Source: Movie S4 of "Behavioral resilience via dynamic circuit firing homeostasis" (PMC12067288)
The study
The authors image intact third-instar Drosophila larvae, with the nervous system in place, to ask how motor neuron activity and locomotion relate to the strength of transmission from motor neuron to muscle. Some animals have weakened synapses; the caption does not give this larva's genotype.

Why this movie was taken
It illustrates high-magnification imaging of neuromuscular junctions (NMJs) of two motor inputs, tonic type Ib and phasic type Is. The larva is unanaesthetised, dorsal side up, in a narrow chamber under a coverslip, so it can move and NMJs may shift or change shape. The single grey channel is SynapGCaMP6f, a calcium sensor at the postsynaptic membrane of muscle; it brightens when calcium enters through glutamate receptors during transmission. The text describes a field with dorsal muscles 1, 2, 9 and 10 of segment A1 (Methods: A1 or A2). Nothing is labelled in the frames. Imaging was widefield at 20 Hz; playback timing is not stated. No clock or scale bar.

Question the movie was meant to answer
When and where does synaptic calcium change at individual NMJs in a behaving larva, and can the two input types be followed separately?

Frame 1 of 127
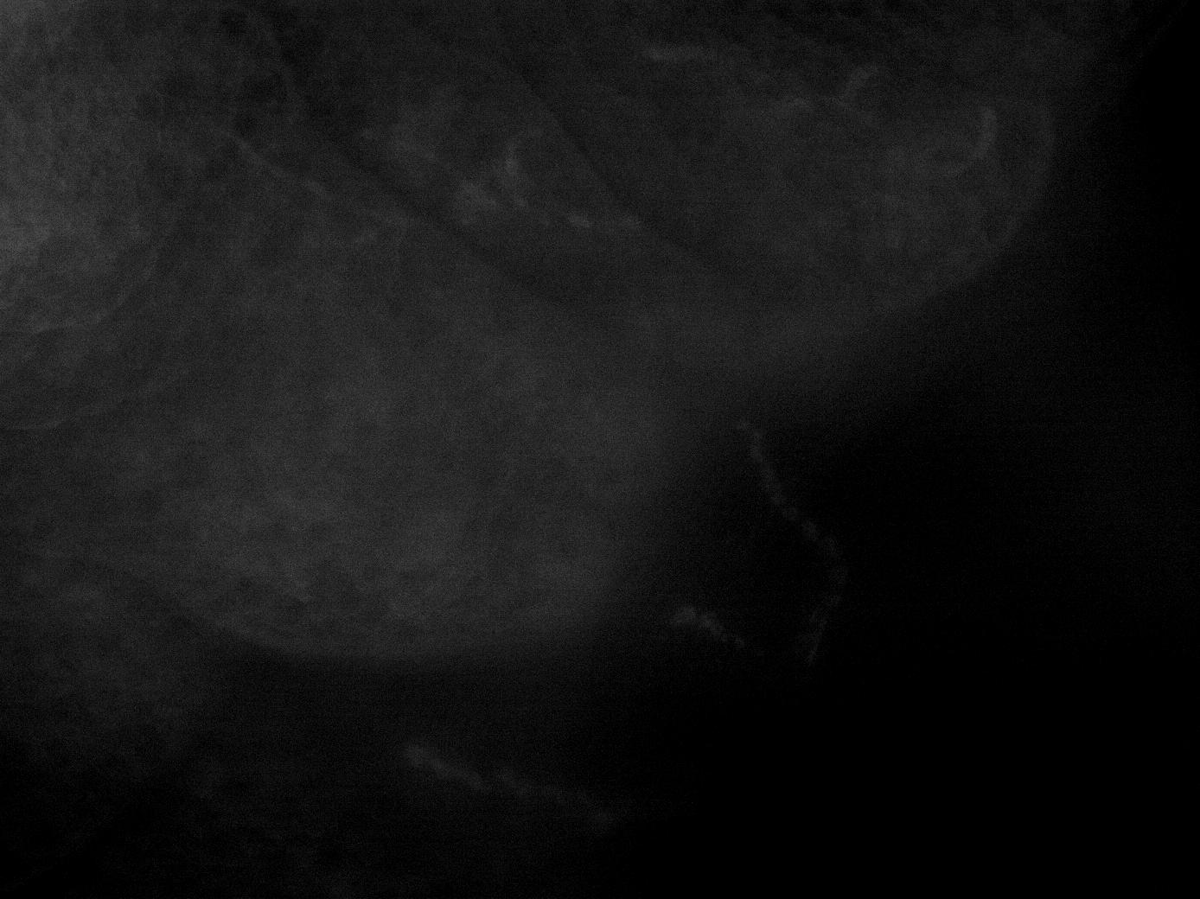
Each larval body-wall muscle is a single giant cell driven by glutamate from motor axons, which end in chains of swellings, the boutons. From other work, a tonic Ib neuron usually serves one muscle through large boutons, whereas a phasic Is neuron branches to several muscles and forms smaller boutons facing a thinner postsynaptic membrane. During crawling, central circuits fire these neurons in bursts, segment by segment; released glutamate opens receptors on the muscle, calcium enters with the current, and the muscle contracts. SynapGCaMP6f sits in that muscle membrane, so it reports transmission received, not axonal spikes directly. The experiment asks when each junction is active in a behaving animal, and whether Ib and Is inputs can be read separately.

At this moment the junctions are probably between bursts: the beaded arbors are only faintly brighter than the muscle around them, and none stands out as strongly active, consistent with resting sensor fluorescence, though one frame cannot establish a baseline. Several arbors lie on different muscles, including a curved chain with a shorter, thicker branch nearby. Bouton size hints at input type, but I would not assign Ib or Is yet. The broad haze is probably out-of-focus tissue, which limits reading of the junctions over it.

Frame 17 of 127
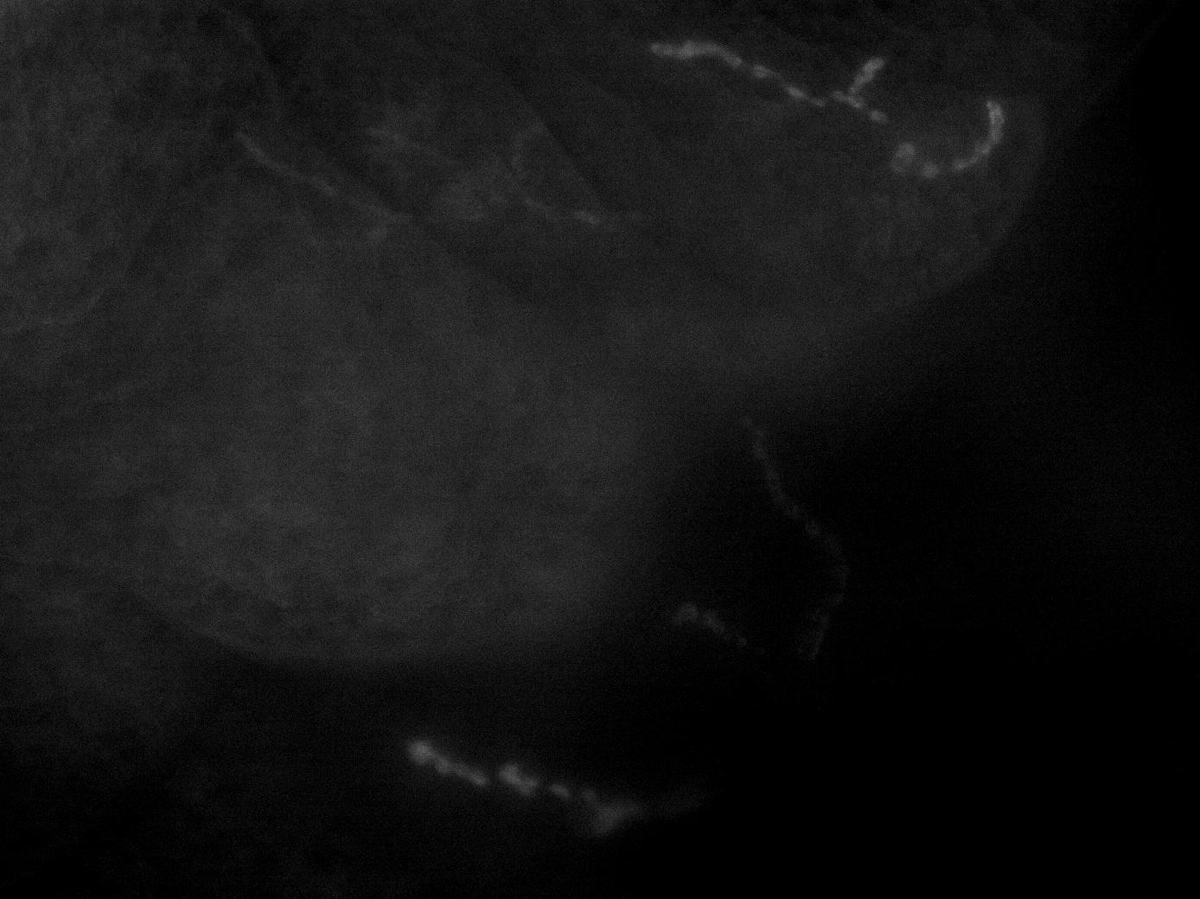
The motor neurons are now driving different junctions at different times, so transmission is not one synchronous burst. SynapGCaMP6f rises first along the thick-beaded upper arbor, whose straight chain and hooked end brighten together and stay active. The curved chain and its shorter partner follow with two short pulses, a single-frame jump and then a slightly longer one, and have decayed almost to their starting level. They rise and fall together each time, as expected if one axon supplies both. The lowest arbor joins later, dips, and is bright again now, suggesting renewed release there.

A fine, branching arbor flashes along its whole length just after the lowest arbor rises, then largely fades. Its thin branches and brief response might suggest an Is input, but the curved chain, whose boutons are larger, responds just as briefly here. Duration therefore does not yet separate the input types, and a tonic neuron serving its own muscle would fit equally well.

Because the junctions brighten separately and barely move, focus or motion alone is an unlikely cause. Calcium entry occurs here without obvious shortening, perhaps because the drive is weak or the muscle is held under tension.

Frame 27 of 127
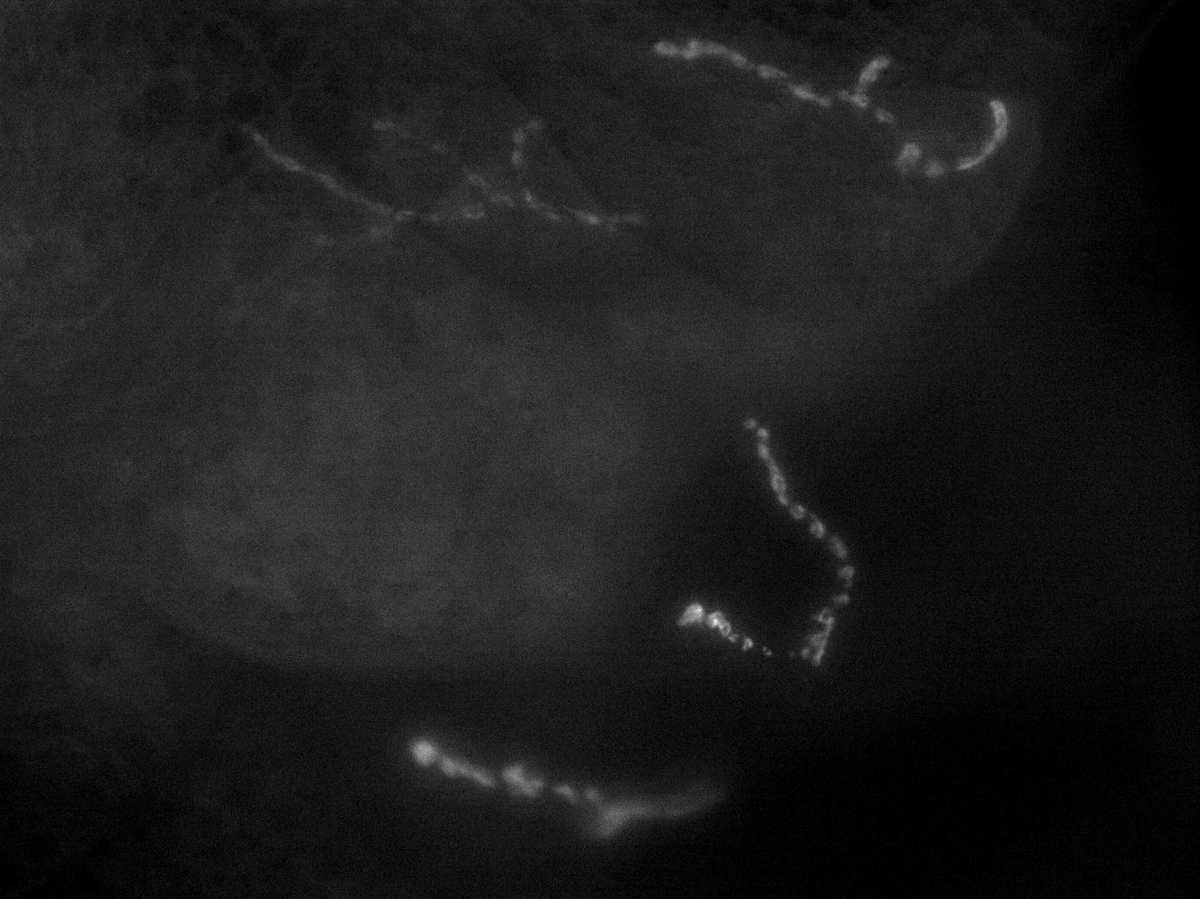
Drive has now spread to nearly all the visible junctions, so inputs that were staggered overlap. The curved chain and its shorter partner receive a new and longer bout of transmission after their two earlier pulses: both brighten together abruptly, then stay bright and climb further. Repeated co-activation strengthens the case for a shared axon, and the sustained signal suggests continued firing, with calcium entering faster than the sensor and muscle can clear it. Many boutons appear as bright rims around darker centres, as expected for a sensor in the muscle membrane wrapping each bouton.

The fine, branching arbor joins last, its branches lighting nearly together while the thick-beaded arbors are already active. Late onset alone does not identify the input. Other work reports that Ib neurons are engaged before Is neurons during locomotion (PMC7772194), but Ib neurons of different muscles can also start at different times, as the other arbors here did. The tissue around this arbor shifts slightly, perhaps as a contraction begins; a focus change could sharpen its branches, but would not explain the separate, earlier rise of the curved chain.

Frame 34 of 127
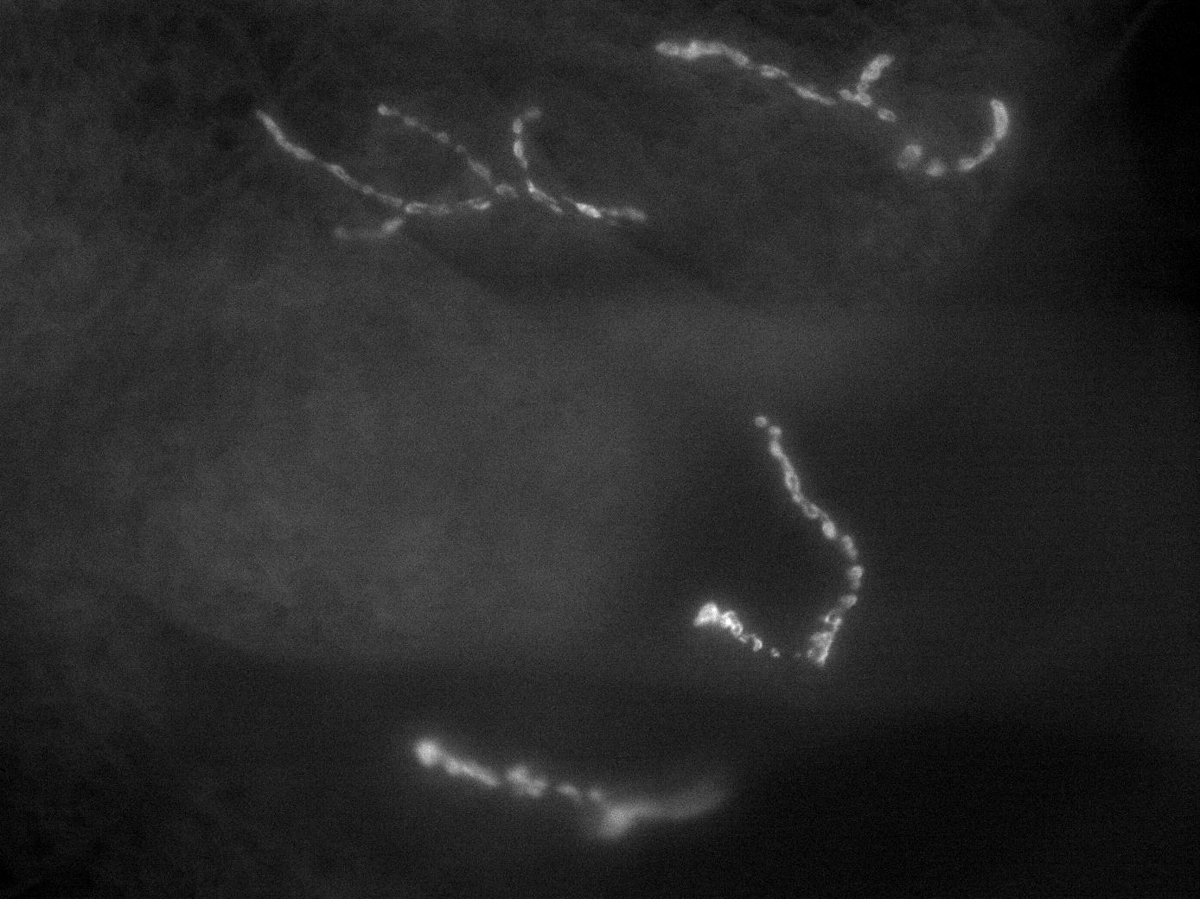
The fine, branching arbor is now fully recruited: its signal nearly doubles in steps rather than flashing, and all its branches rise together, including a side branch that was faint before. One axon carrying a train of spikes to every branch would produce this, with calcium building up because each release event arrives before the last has cleared. Its sharper beads suggest that a focus shift adds to the rise. The response now lasts as long as those of the thick-beaded arbors, so its earlier brevity says little about input type.

The other junctions are still gaining too: the curved chain rises by nearly half and the upper and lowest arbors by a quarter to a third, so the inputs overlap in growing, sustained drive.

The muscle under the curved chain is already shortening modestly. The gap between the partner's tip and the chain's corner closes by about 6%, and the far end of the fine arbor draws toward its own side branch, while the upper arbor hardly moves. This unequal compression fits early contraction, although pull from neighbouring muscles or tilt could contribute.

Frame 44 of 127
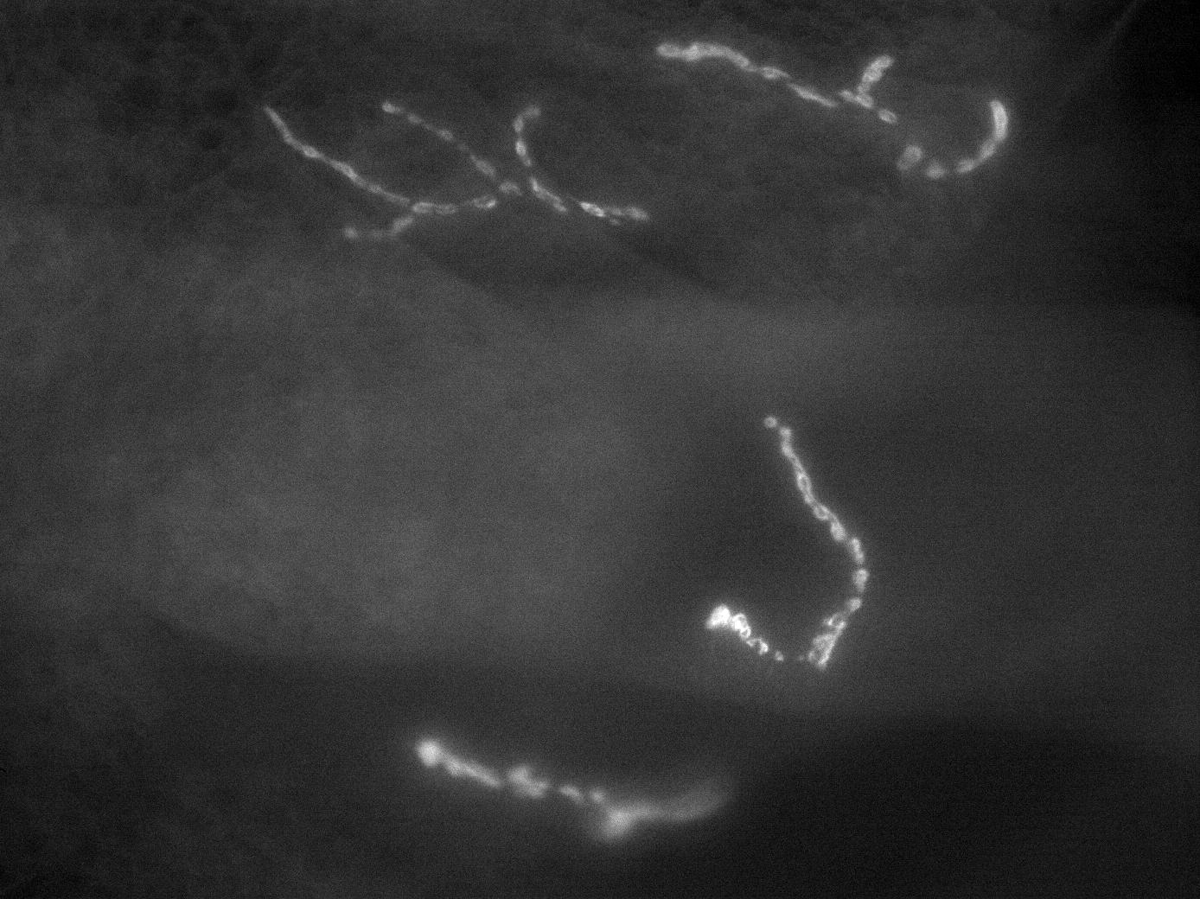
The motor neurons are largely holding their drive, and the modest shortening continues. The gap between the partner's tip and the chain's corner closes by a further 7% or so as the tip moves in and the corner stays nearly fixed, and the far end of the fine arbor moves in toward its other end. This unequal compression suggests local shortening rather than whole-body drift, though tilt could mimic some of it.

The curved chain and its partner brighten only a little more, and the upper and lowest arbors stay near a plateau, where calcium entry and clearance roughly balance (or the sensor nears saturation). The fine arbor's motor neuron seems to pause briefly: its branches lose about a quarter of their signal within a frame, then recover over the next few frames while the other arbors barely waver.

The muscle under the curved chain also brightens diffusely and gradually, up to a fairly distinct border with its darker neighbour. In the same study's lower-magnification crawling movie, whole muscle fields brighten in this way, sharply bounded by the segment, as their junctions become active. Calcium rising throughout the fibre, from internal stores and voltage-gated channels, would fit, with shifting out-of-focus tissue as a possible contributor.

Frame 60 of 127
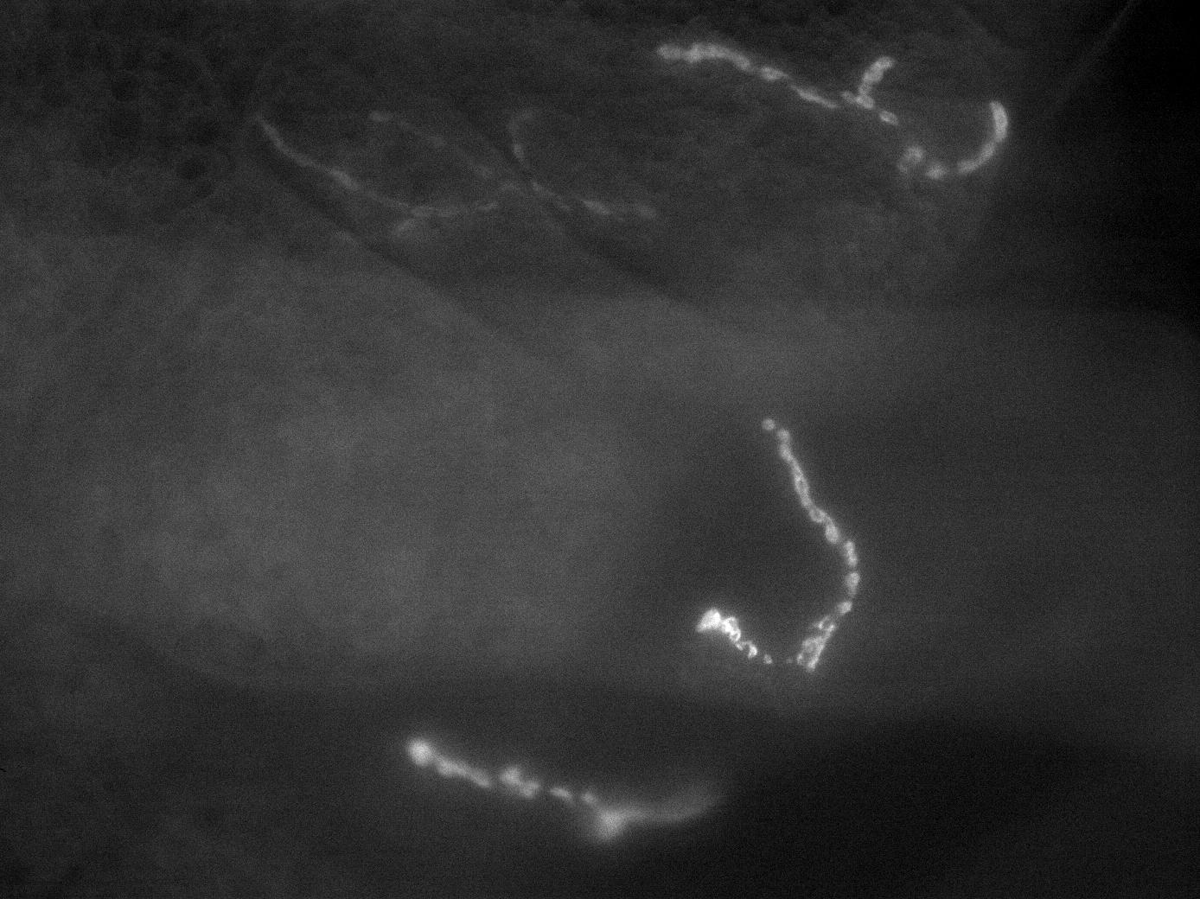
A second, much fainter set of boutons flashes briefly, and then the neuron serving the fine, branching arbor appears to stop firing while other inputs keep driving their muscles. The small boutons light up in the same frame beside the curved chain's partner, below the fine arbor, beside the hook of the upper arbor and near the lowest arbor, peak one frame later and have largely faded a few frames after that. Matched timing at four separate places is what one branching axon would produce. In other work a single dorsal Is neuron supplies muscles 1, 2, 9 and 10 among others (PMC6994239), so this is the best Is candidate so far, although one event cannot prove it.

The fine arbor holds its signal for most of the interval, then loses about two thirds of it within a few frames along all its branches, as expected if one axon falls silent and calcium clears. It also blurs as edges in a neighbouring layer sharpen, so defocus probably deepens the loss. The curved chain, its partner and the upper arbor stay bright, which argues against a general drop in light or drive. Because sustained, strong signal in the fine arbor contrasts with the weak flash just below it, the fine arbor is more likely Ib.

Shortening has levelled off: the partner's tip and the chain's corner hardly change their separation.

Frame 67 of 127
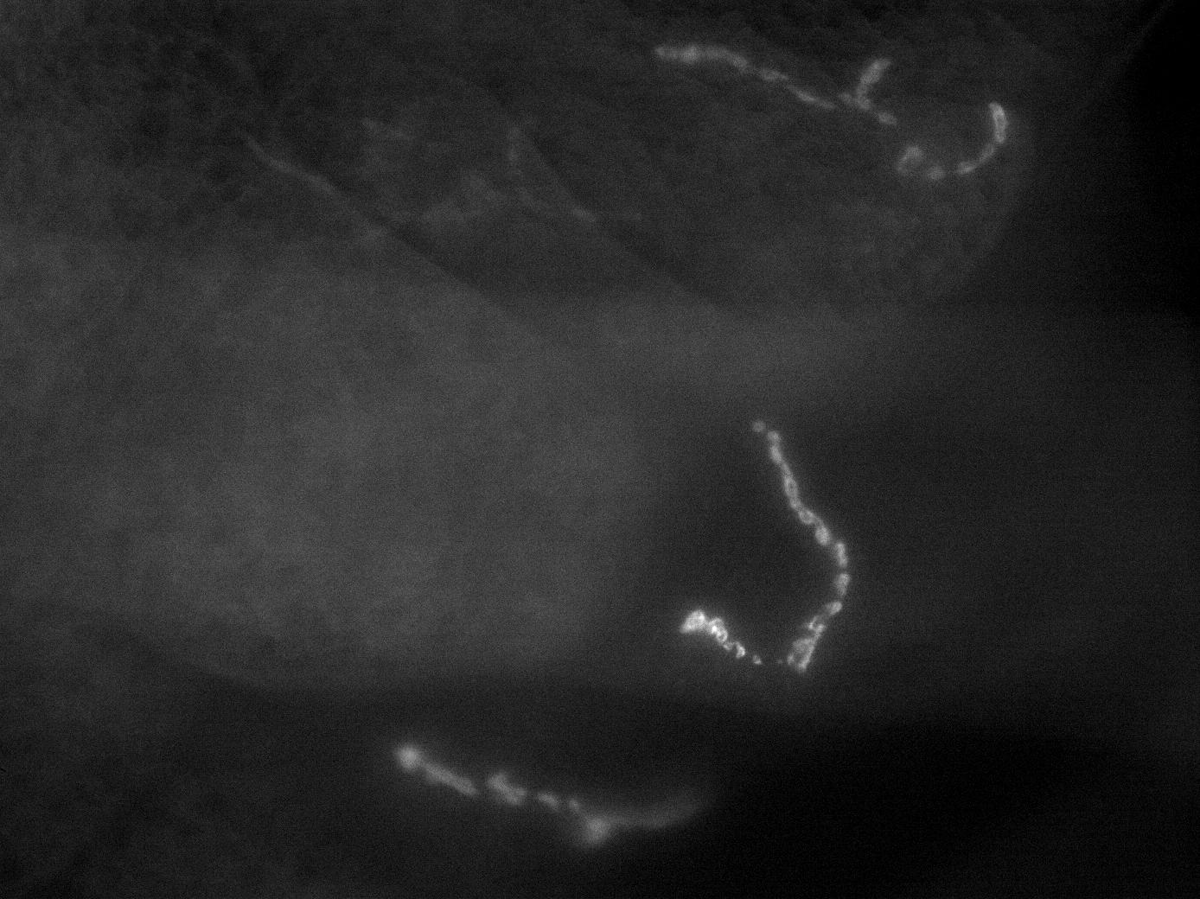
Drive to the muscles is winding down unevenly, so the fine, branching arbor was only the first input to fall off. The upper and lowest arbors lose roughly a quarter to a third of their signal, whereas the curved chain and its partner lose less than a tenth; all stay well above their starting level. The chain keeps its crisp bouton rims, so defocus is unlikely to explain its decline. These neurons are probably firing more slowly or have just stopped, letting calcium clearance outpace entry. The fine arbor brightens briefly once more, then sinks almost into the background, though its outline also blurs, so its silence is less certain. The faint small boutons are no longer distinct, consistent with a brief burst.

The diffuse signal over the curved chain's muscle falls by about a third, more steeply than the chain itself. A general loss of light would not spare the chain, so this glow probably has its own source, perhaps calcium falling throughout the fibre or active tissue moving out of focus.

The chain, its partner and the lowest arbor shift the same way, mostly pulled along together. The partner's tip also moves slightly farther from the chain's corner, reopening the gap by about 5%, so the earlier compression is easing.

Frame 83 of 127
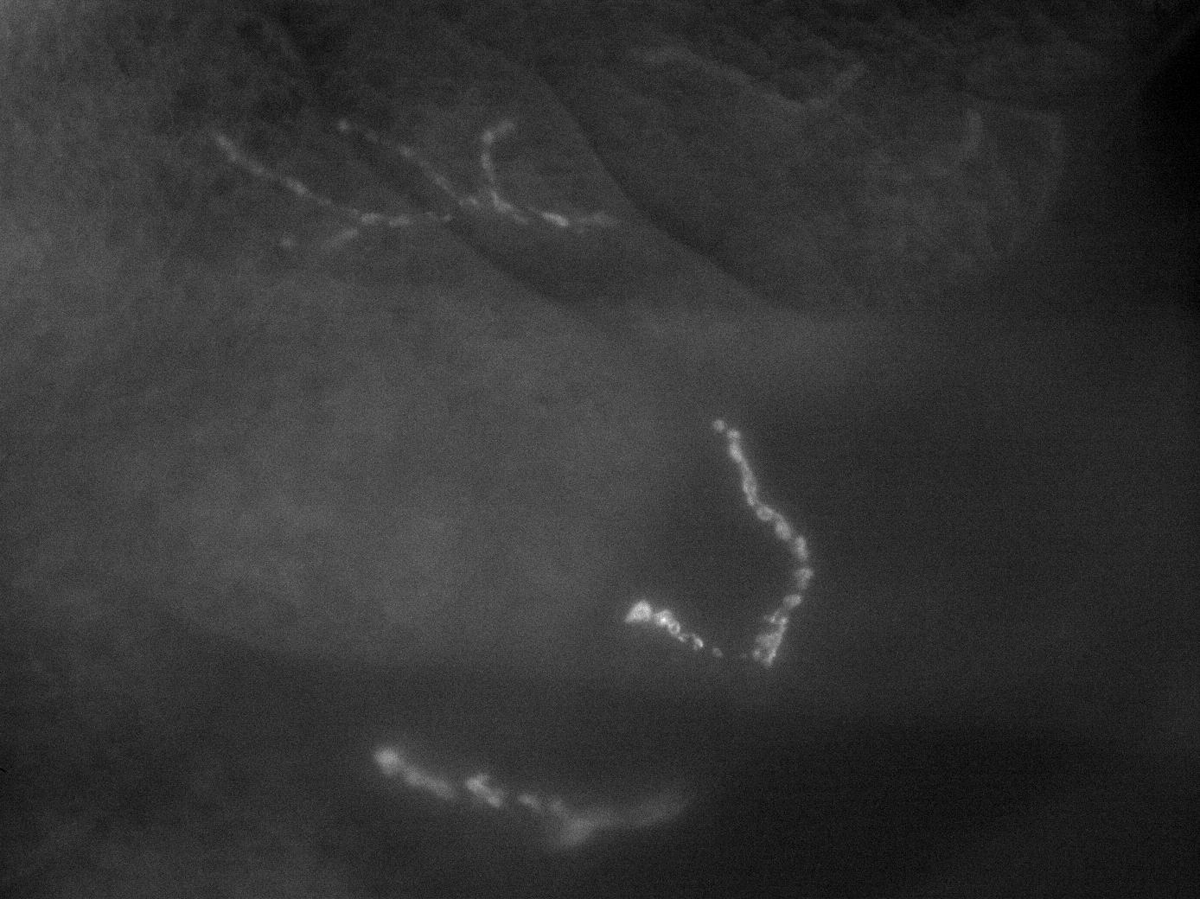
The motor neurons complete one bout of drive and begin another. Transmission first falls everywhere: the upper and lowest arbors fade almost to their starting level, while the curved chain drops to a little over half and never goes dark. The lowest arbor, the chain and the partner then brighten again at about the same time, so their axons have probably resumed firing. The fine arbor follows, switching on within a single frame along all its branches, as expected if one axon recruits the whole arbor. The arbor does not jump or refocus at that instant, so renewed transmission is the likely cause and its earlier fade was probably real silence.

The fine arbor also slides past the oblique edges near it, which move the opposite way, so those edges belong to another layer and give no sign that it crosses a muscle border. A Ib neuron confined to one muscle therefore remains the better reading.

The upper arbor has not rejoined, though blur makes its silence uncertain. The partner's tip keeps moving away from the chain's corner until their gap is a few percent wider than at the start, so this muscle has probably relaxed and been stretched, perhaps by neighbours pulling harder, and stays long even as drive returns.

